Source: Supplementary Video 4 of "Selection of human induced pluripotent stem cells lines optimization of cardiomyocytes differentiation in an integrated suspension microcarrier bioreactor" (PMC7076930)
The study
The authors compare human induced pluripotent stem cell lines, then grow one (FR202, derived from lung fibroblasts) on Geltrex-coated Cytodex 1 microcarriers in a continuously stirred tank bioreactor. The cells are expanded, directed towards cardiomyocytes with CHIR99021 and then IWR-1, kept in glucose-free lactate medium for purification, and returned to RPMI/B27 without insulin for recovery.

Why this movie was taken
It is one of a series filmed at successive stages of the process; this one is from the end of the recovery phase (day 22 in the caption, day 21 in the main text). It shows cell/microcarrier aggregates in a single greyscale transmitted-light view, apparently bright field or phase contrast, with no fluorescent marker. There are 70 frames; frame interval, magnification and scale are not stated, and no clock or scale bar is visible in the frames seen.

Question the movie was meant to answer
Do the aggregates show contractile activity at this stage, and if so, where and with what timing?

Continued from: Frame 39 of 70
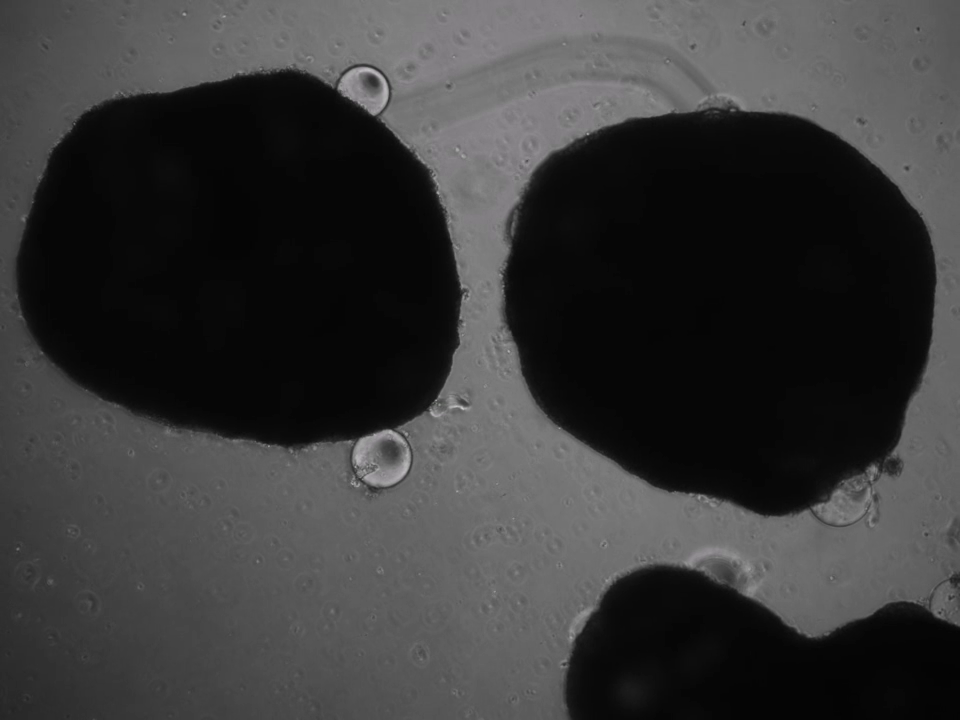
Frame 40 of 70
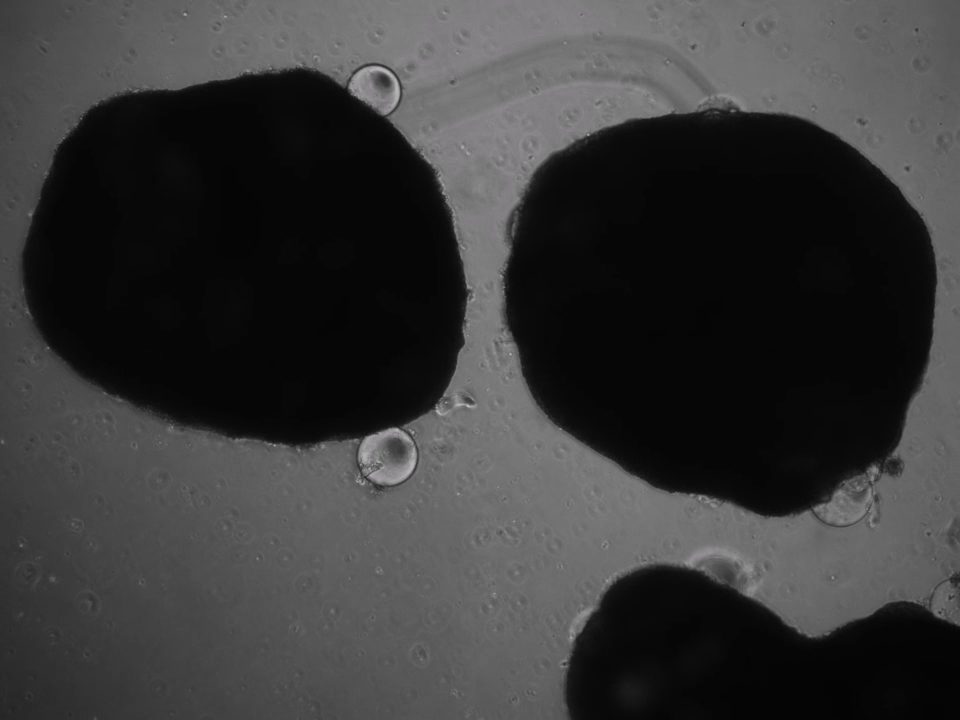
The left-hand aggregate is pulling in its fourth beat, on schedule: the pulls begin near frames 14, 27 and now 40, keeping the spacing at about 13 frames. The lag from its peak to the neighbour's next pull has also grown over three cycles, from about 3 frames to about 6, which argues against either tissue triggering the other and supports separate oscillators.

The beat has the same form as before. After the slight change of shape in frame 39, the outer and facing margins advance together toward the neighbour, the lower margin rises slightly, and the upper bead travels about twice as far as the lower, so the tissue again swings and tilts, with little change in width. Particles alongside its facing margin follow over a shorter distance, as dragged fluid would carry them; others, probably at another depth, stay put.

The neighbour and lobed aggregate are nearly still.

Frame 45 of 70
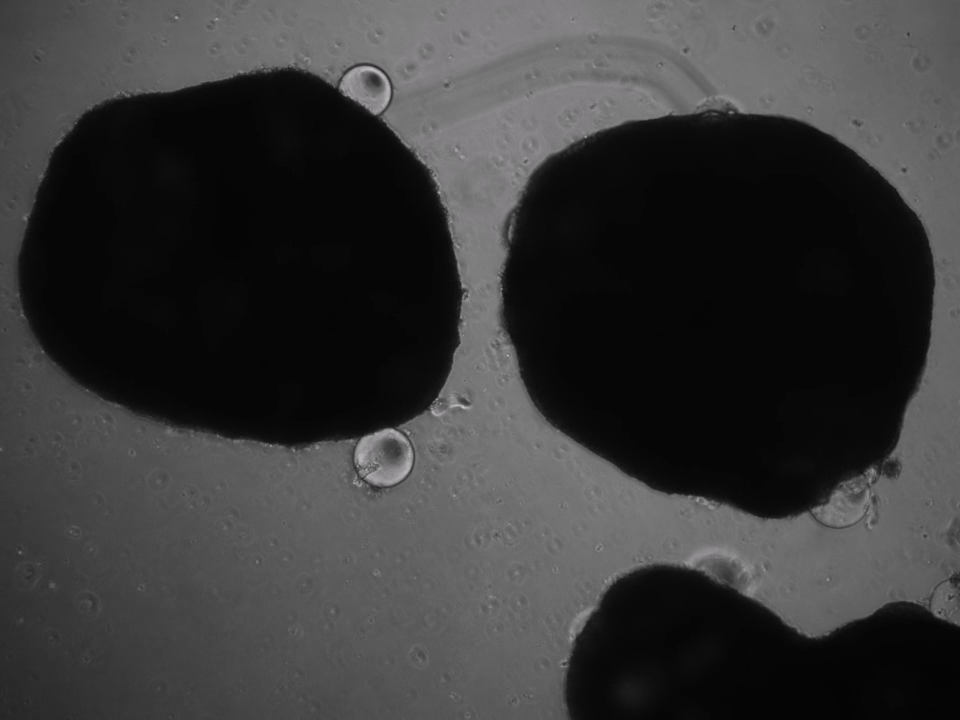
The left-hand aggregate completes its fourth beat and relaxes, so its muscle is still cycling with no visible sign of slowing or weakening. The pull carries through frames 41–42, putting the peak again about 13 frames after the last. Its outer margin and upper bead have made most of their sideways travel by frame 41, but both beads and both side margins reach their highest point only in frame 42, when the tissue is also most shortened along the line toward the neighbour. The whole tissue therefore moves in two stages, perhaps because excitation reaches regions at different times or because the aggregate rolls while shortened. The largest recoil comes by frame 43, and slower creep follows through 45, repeating the fast-then-slow release of the third beat.

The upper bead again returns farther than the lower, and nearby particles move back with it while others barely shift.

The neighbour creeps slightly toward the left-hand tissue without a new pull, probably the tail of its third relaxation, with some fluid drag possible. The lobed aggregate stays still, so it again ignores the left-hand beat.

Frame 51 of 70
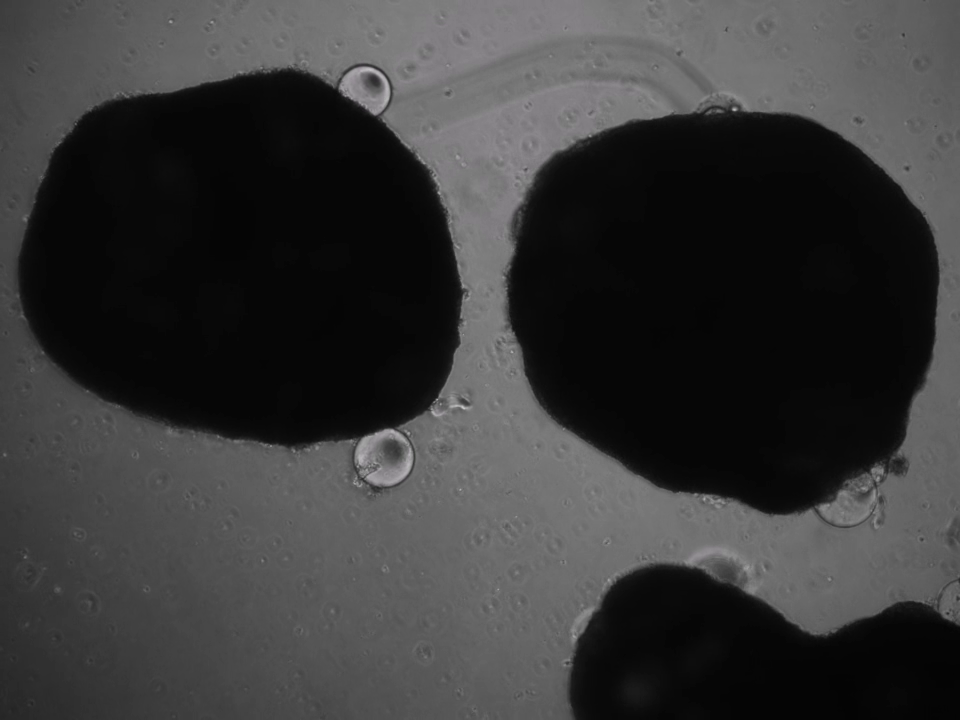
The neighbouring aggregate has started its fourth beat, so its pacemaking tissue has kept an interval of about 14–15 frames with no visible loss of strength. After resting through frame 49, its facing margin withdraws in frame 50 and further in 51. The lower margin rises, and the far margin and lower bead move outward almost as far, repeating the swing with slight shortening. The small bead on the facing side darkens again, so the suspected roll also recurs.

The left-hand aggregate stays at rest between beats. The delay from its peak to the neighbour's pull has grown again, to about 8–9 frames, as two uncoupled oscillators of different period would produce. Its next pull is due near frame 53, which would overlap this one.

The lobed aggregate has started its fourth beat ahead of the neighbour. Its left lobe edges outward in frame 48, its right-hand lobe rises in 49 while the neighbour still rests, and by 51 its bead has moved over twice as far as its left lobe. Its beats come about every 14.4 frames against about 14.8, and its lead has grown to more than one frame. That small but steady drift supports a third, separate pacemaker.

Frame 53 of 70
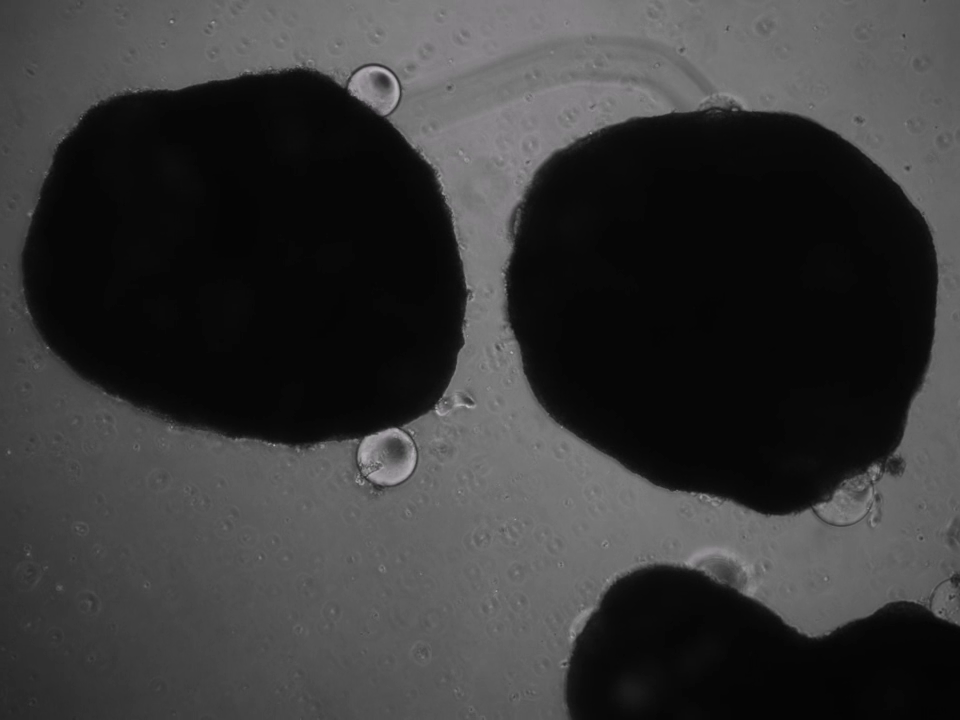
The left-hand aggregate has started its fifth beat, and its pacemaker keeps time even while the neighbour is still mostly contracted. The tissue narrows slightly parallel to the line of its beads in frame 52, then in 53 its outer and facing margins advance together and the upper bead travels well beyond the lower one. Pulls beginning near frames 14, 27, 40 and 53 keep the 13-frame spacing. This beat overlaps the neighbour's without a visible shift in timing, further support for two electrically separate oscillators.

The neighbour has begun only a slight recoil: its facing margin and lower bead edge back toward the left-hand tissue, probably as calcium clearance starts to release tension.

The lobed aggregate has already let go. Its right-hand bead makes most of its return in frame 52 alone and is almost home in 53, while the neighbour is still displaced. It started first and finished first, as an independent contraction would, and its more abrupt release may reflect a smaller moving mass, weaker anchorage or faster calcium removal.

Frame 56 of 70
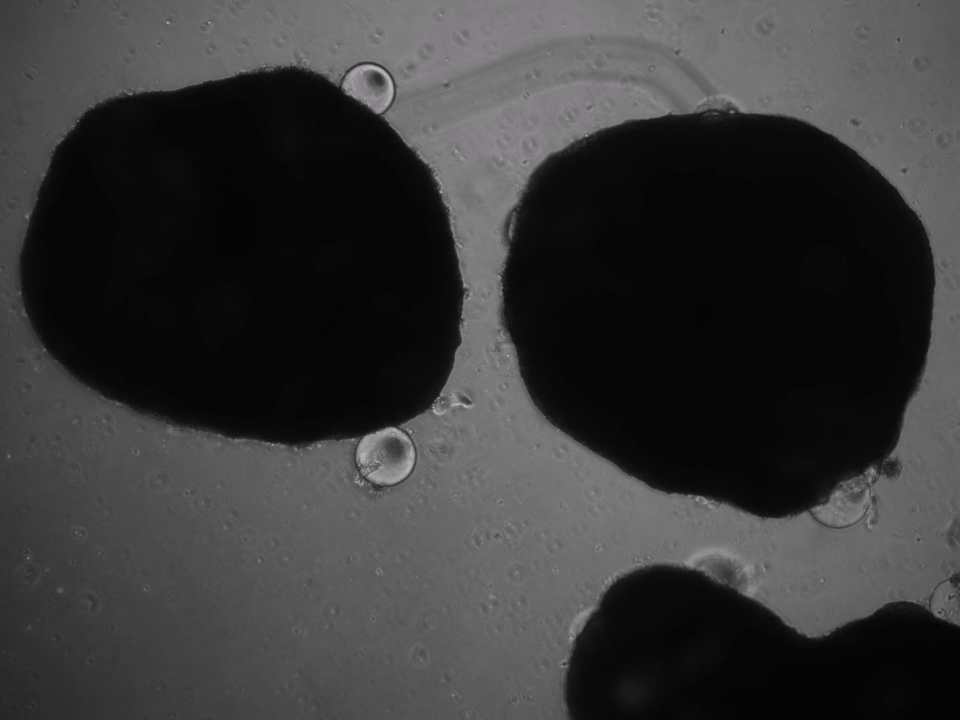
The left-hand aggregate reaches the peak of its fifth beat and starts to relax, and its peaks are still about 13 frames apart. Its upper bead levels off sideways by frames 54–55, while the lower bead still edges inward and the whole tissue, both beads included, keeps rising until 55. This repeats the two-stage movement of the fourth beat, so it is probably built into the tissue through regional delay or a roll. The outer margin and both beads then recoil in frame 56, the upper bead farther, and nearby particles follow.

The neighbour continues its fourth relaxation. Its facing margin extends toward the left-hand tissue, the far margin follows over a shorter distance, and the rim of its small facing bead clears again, as expected if shortening and roll reverse together. Both tissues move the same way in frame 56, but the neighbour had begun relaxing first, so this is not a shared beat.

The lobed aggregate is still, having finished its recoil while the neighbour was displaced. It would have followed the neighbour if merely tethered, so its own contraction is much the better explanation.

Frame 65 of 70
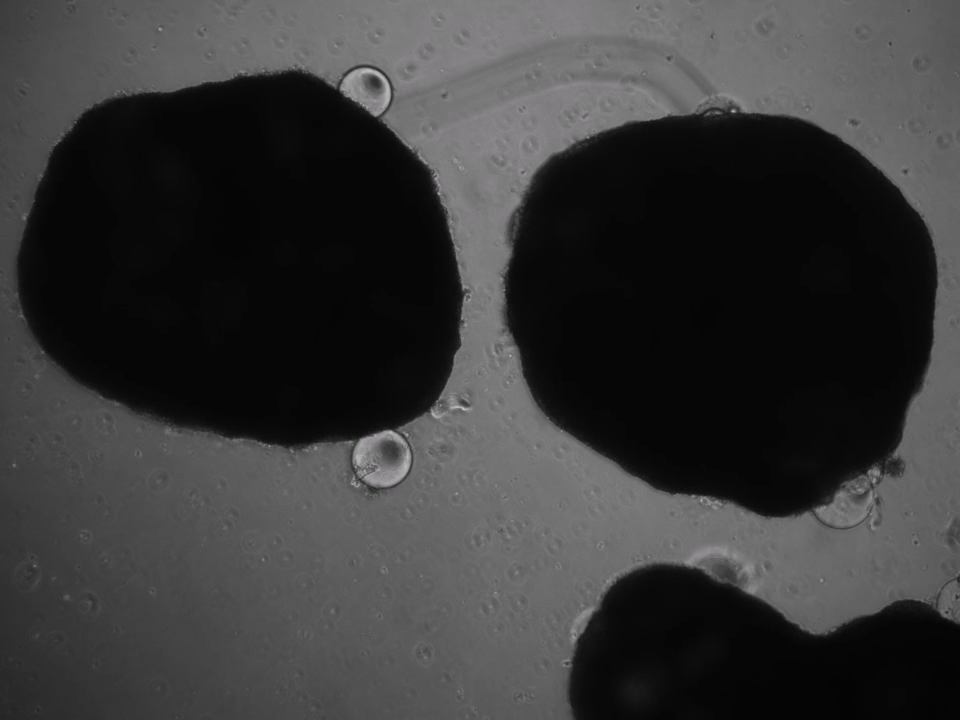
The neighbouring aggregate has begun its fifth beat on its own schedule. It rests through frame 64, then in 65 its facing and far margins and lower bead shift away from the left-hand tissue, and the small facing bead darkens again. With onsets near 21, 35, 50 and now 65, its pacemaker still fires about every 15 frames. Its outline shrinks by about a third of a per cent, so shortening accompanies the swing and roll.

The left-hand aggregate finishes its fifth relaxation by about frame 61 and rests. In this late recoil, both beads sink and move back about equally, unlike the tilt earlier in relaxation, which fits a slower, more general release after the main contracting region lets go. In frame 65 it narrows slightly parallel to the line of its beads, the usual first sign of a beat.

The lobed aggregate beats for a fifth time, clearly ahead of the neighbour. Its right-hand lobe rises in frame 63 and its bead has swung far out by 64, with the neighbour still at rest. The lead, almost nothing at the first beat, is now about two frames. Neither a tether nor electrical coupling with a fixed delay would drift this way, so the lobed tissue has its own pacemaker.

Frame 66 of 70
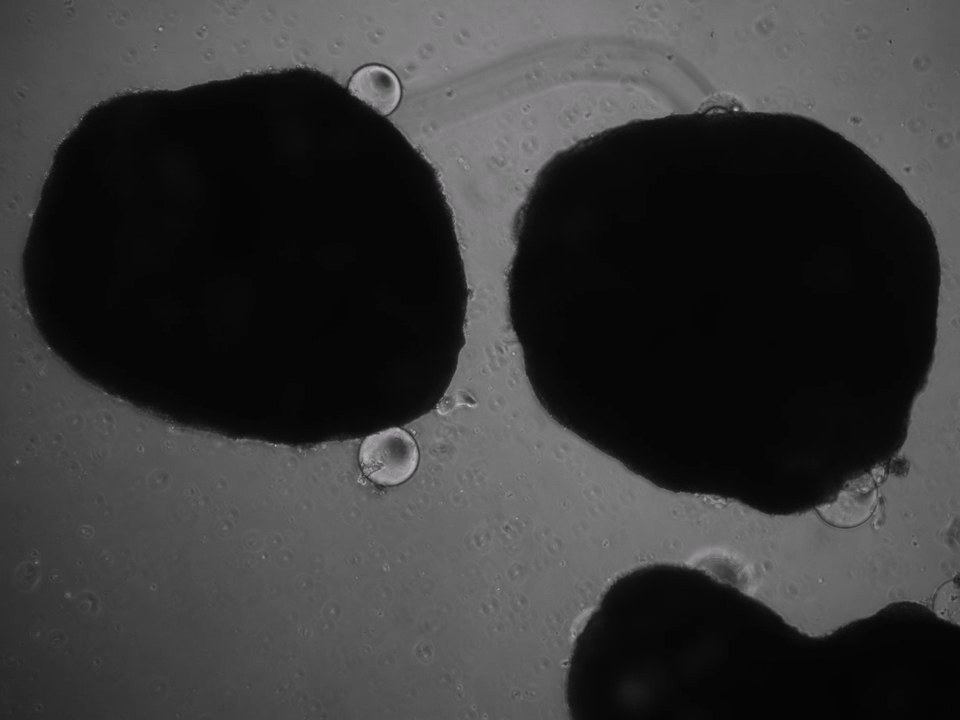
The left-hand aggregate is pulling in its sixth beat on schedule, so its pacemaker has held roughly 13 frames between beats with no sign of fatigue. Its upper bead again travels farther than the lower one. The outer and facing margins advance toward the neighbour by about the same distance, so this stage is mostly swing and tilt, with only slight shortening across the tissue.

The neighbour is still pulling: its facing and far margins and lower bead move farther away from the left-hand tissue. The two beats now nearly coincide, but the left-hand pull trails by only 1–2 frames, compared with about 3 last time. That steady drift fits two oscillators of slightly different period passing through phase, rather than one triggering the other.

The lobed aggregate's right-hand bead is already moving back while the neighbour's pull continues. Two tissues going opposite ways cannot be one dragging the other, so this confirms that the lobed tissue contracts and relaxes on its own timing. All three tissues are in different stages of a beat at once.

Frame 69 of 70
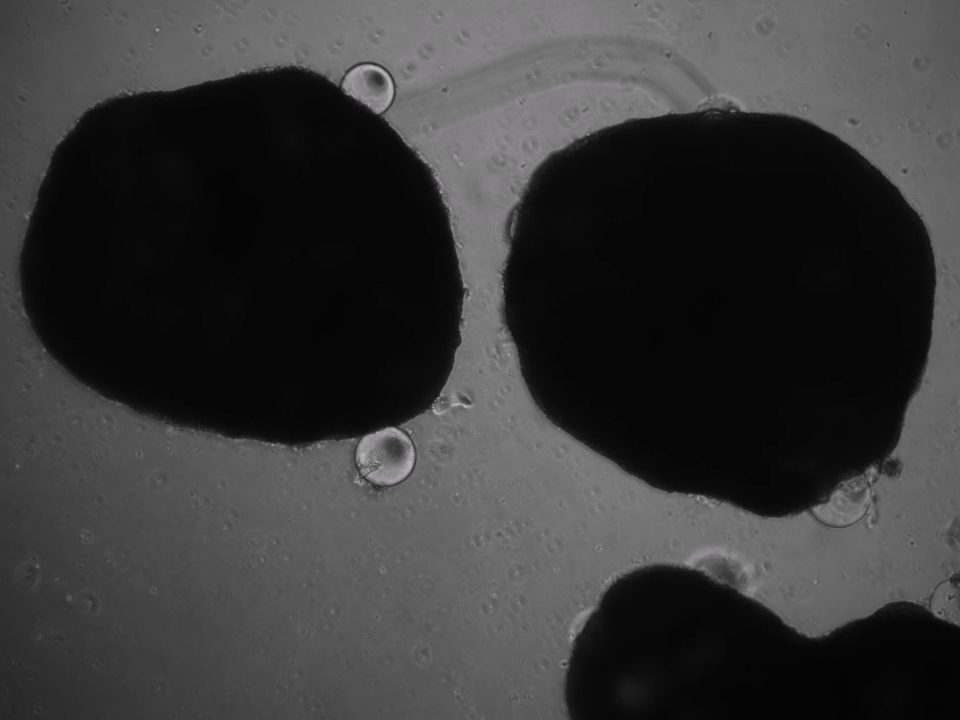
The left-hand aggregate peaks in its sixth beat and lets go, so its muscle is still cycling about every 13 frames as the movie ends. Its sideways travel gains almost nothing after frame 67, yet the whole tissue, with both beads and its lower margin, keeps rising until 68. The tissue then recoils sharply in 69, the upper bead slightly farther than the lower. That two-stage movement repeats the fourth and fifth beats, so it probably reflects a fixed activation path or roll.

The neighbour is already relaxing. Its facing margin eases back from frame 67 while the left-hand tissue is still contracted, and its small facing bead clears as the roll reverses. Its release is gradual where the left-hand one is abrupt, probably because of different anchorage or calcium handling, although the left-hand tissue pulling toward it may also hold its facing side back through the fluid. The beats nearly coincide, but each keeps its own course, as expected without electrical coupling.

The lobed aggregate finished its release by frame 67, before either of the others, and is at rest.

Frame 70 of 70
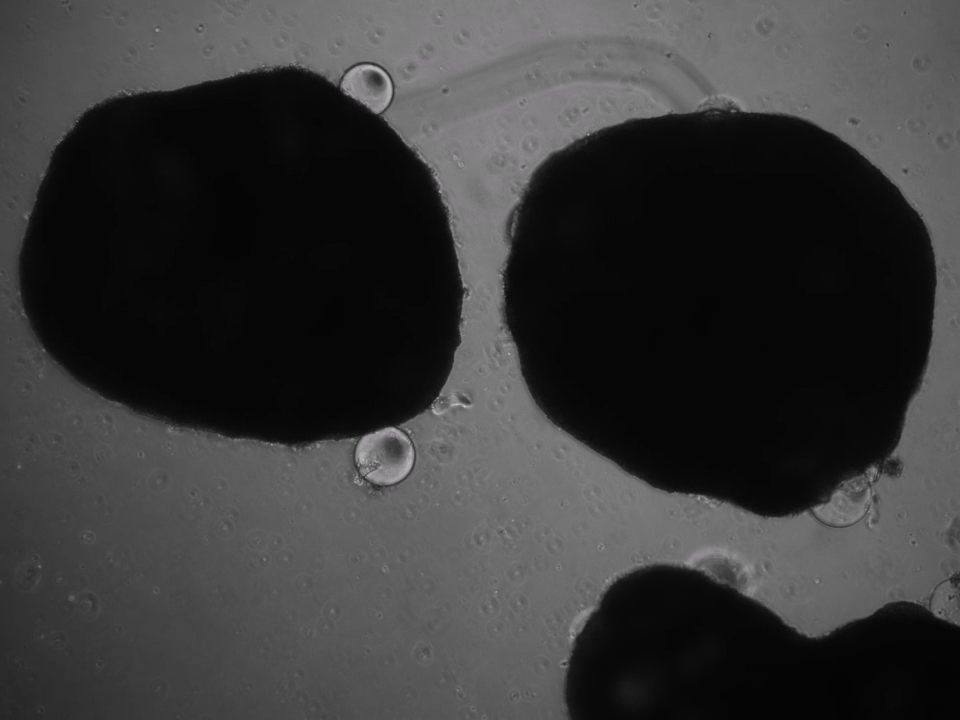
The left-hand aggregate is in the slow tail of its sixth relaxation: its upper bead creeps a little farther back, the lower bead and facing margin barely move, and nearby particles stay put. The large drop in tension came in frame 69, so this probably reflects viscoelastic recoil and residual tension leaving the tissue. The neighbour and the lobed aggregate are almost still, so no new beat has begun.

Over the whole movie, all three tissues contract spontaneously and repeatedly at the end of recovery. The left-hand one beats six times, about every 13 frames. Its neighbour beats five times, about every 14.8, and the lobed one five times, about every 14.3, starting together with the neighbour and ending about two frames ahead. These drifting phases support three separate pacemakers. Without a frame interval the periods cannot be converted to beat rates, and outline motion shows working muscle without revealing the fraction of cells that are cardiomyocytes.

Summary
At the end of recovery, iPSC-derived cells form dense tissues around their microcarriers, and all three tissues in view beat spontaneously. In cardiomyocytes generally, spontaneous depolarisation admits calcium, stored calcium is released, sarcomeres shorten, and calcium removal lets them relax; gap junctions spread excitation through a tissue. Only the mechanical result is visible here.

The left-hand aggregate beats six times, peaking near frames 3, 16, 29, 42, 55 and 68, about every 13 frames. Each pull tilts the tissue toward its neighbour with roughly half a per cent of shortening and carries its upper bead farther than its lower one; a fast release and slow tail follow. The neighbour starts five pulls, near frames 6, 21, 35, 50 and 65, about every 14.8 frames. The lobed aggregate also beats five times, with its right-hand lobe rising near frames 6, 20, 34, 49 and 63, about every 14.3 frames, and it releases most abruptly. It starts together with the neighbour and ends about two frames ahead. No tissue visibly slows or weakens.

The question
The movie clearly shows contractile activity: all three tissues move repeatedly and reversibly, while many loose particles stay put. Frames 13–20 and 52–56 show left-hand beats; 21–24, 35–39 and 50–54 the neighbour's; 34–38 and 63–67 the lobed tissue's. Where and when are answered only partly. Motion is strongest at the left-hand tissue's upper bead, the neighbour's facing and lower margins, and the lobed tissue's right-hand lobe, but the opaque interiors hide which cells shorten, and much of the motion is swing. Timing is regular within each tissue and different between them, but only in frames, so no beat rate follows.

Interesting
The lobed tissue and the neighbour seem synchronised at first, but their periods differ by about half a frame, and by the last beat one is recoiling while the other still pulls. Three separate pacemakers explain this, and it is fairly certain. In other work, paired human iPSC-derived cardiac spheroids also beat at their own rates, one overtaking the other, until compression under a shared movable plate synchronised them (PMC8313529). Tracking these tissues for longer, then bringing two into contact, would show whether they entrain.

Each left-hand beat seen from its start opens with a slight narrowing parallel to the line of its beads, a frame before the main pull, and ends with shortening at right angles to that, as the whole tissue rises. The lobed tissue likewise lifts its right lobe before its left one follows. Excitation may spread from a fixed pacemaker site, or uneven tissues may simply roll. The sequence repeats reliably; its cause is a guess. Fast voltage or calcium mapping of the surface would test it.

The neighbour lets go somewhat more slowly than the left-hand tissue, and the lobed tissue fastest. Calcium removal, cell composition, size or anchorage could differ. Confidence is modest, because the differences are about a frame or less. Calcium transients and force could be recorded from freely suspended aggregates, followed by staining for troponin and non-muscle cells.

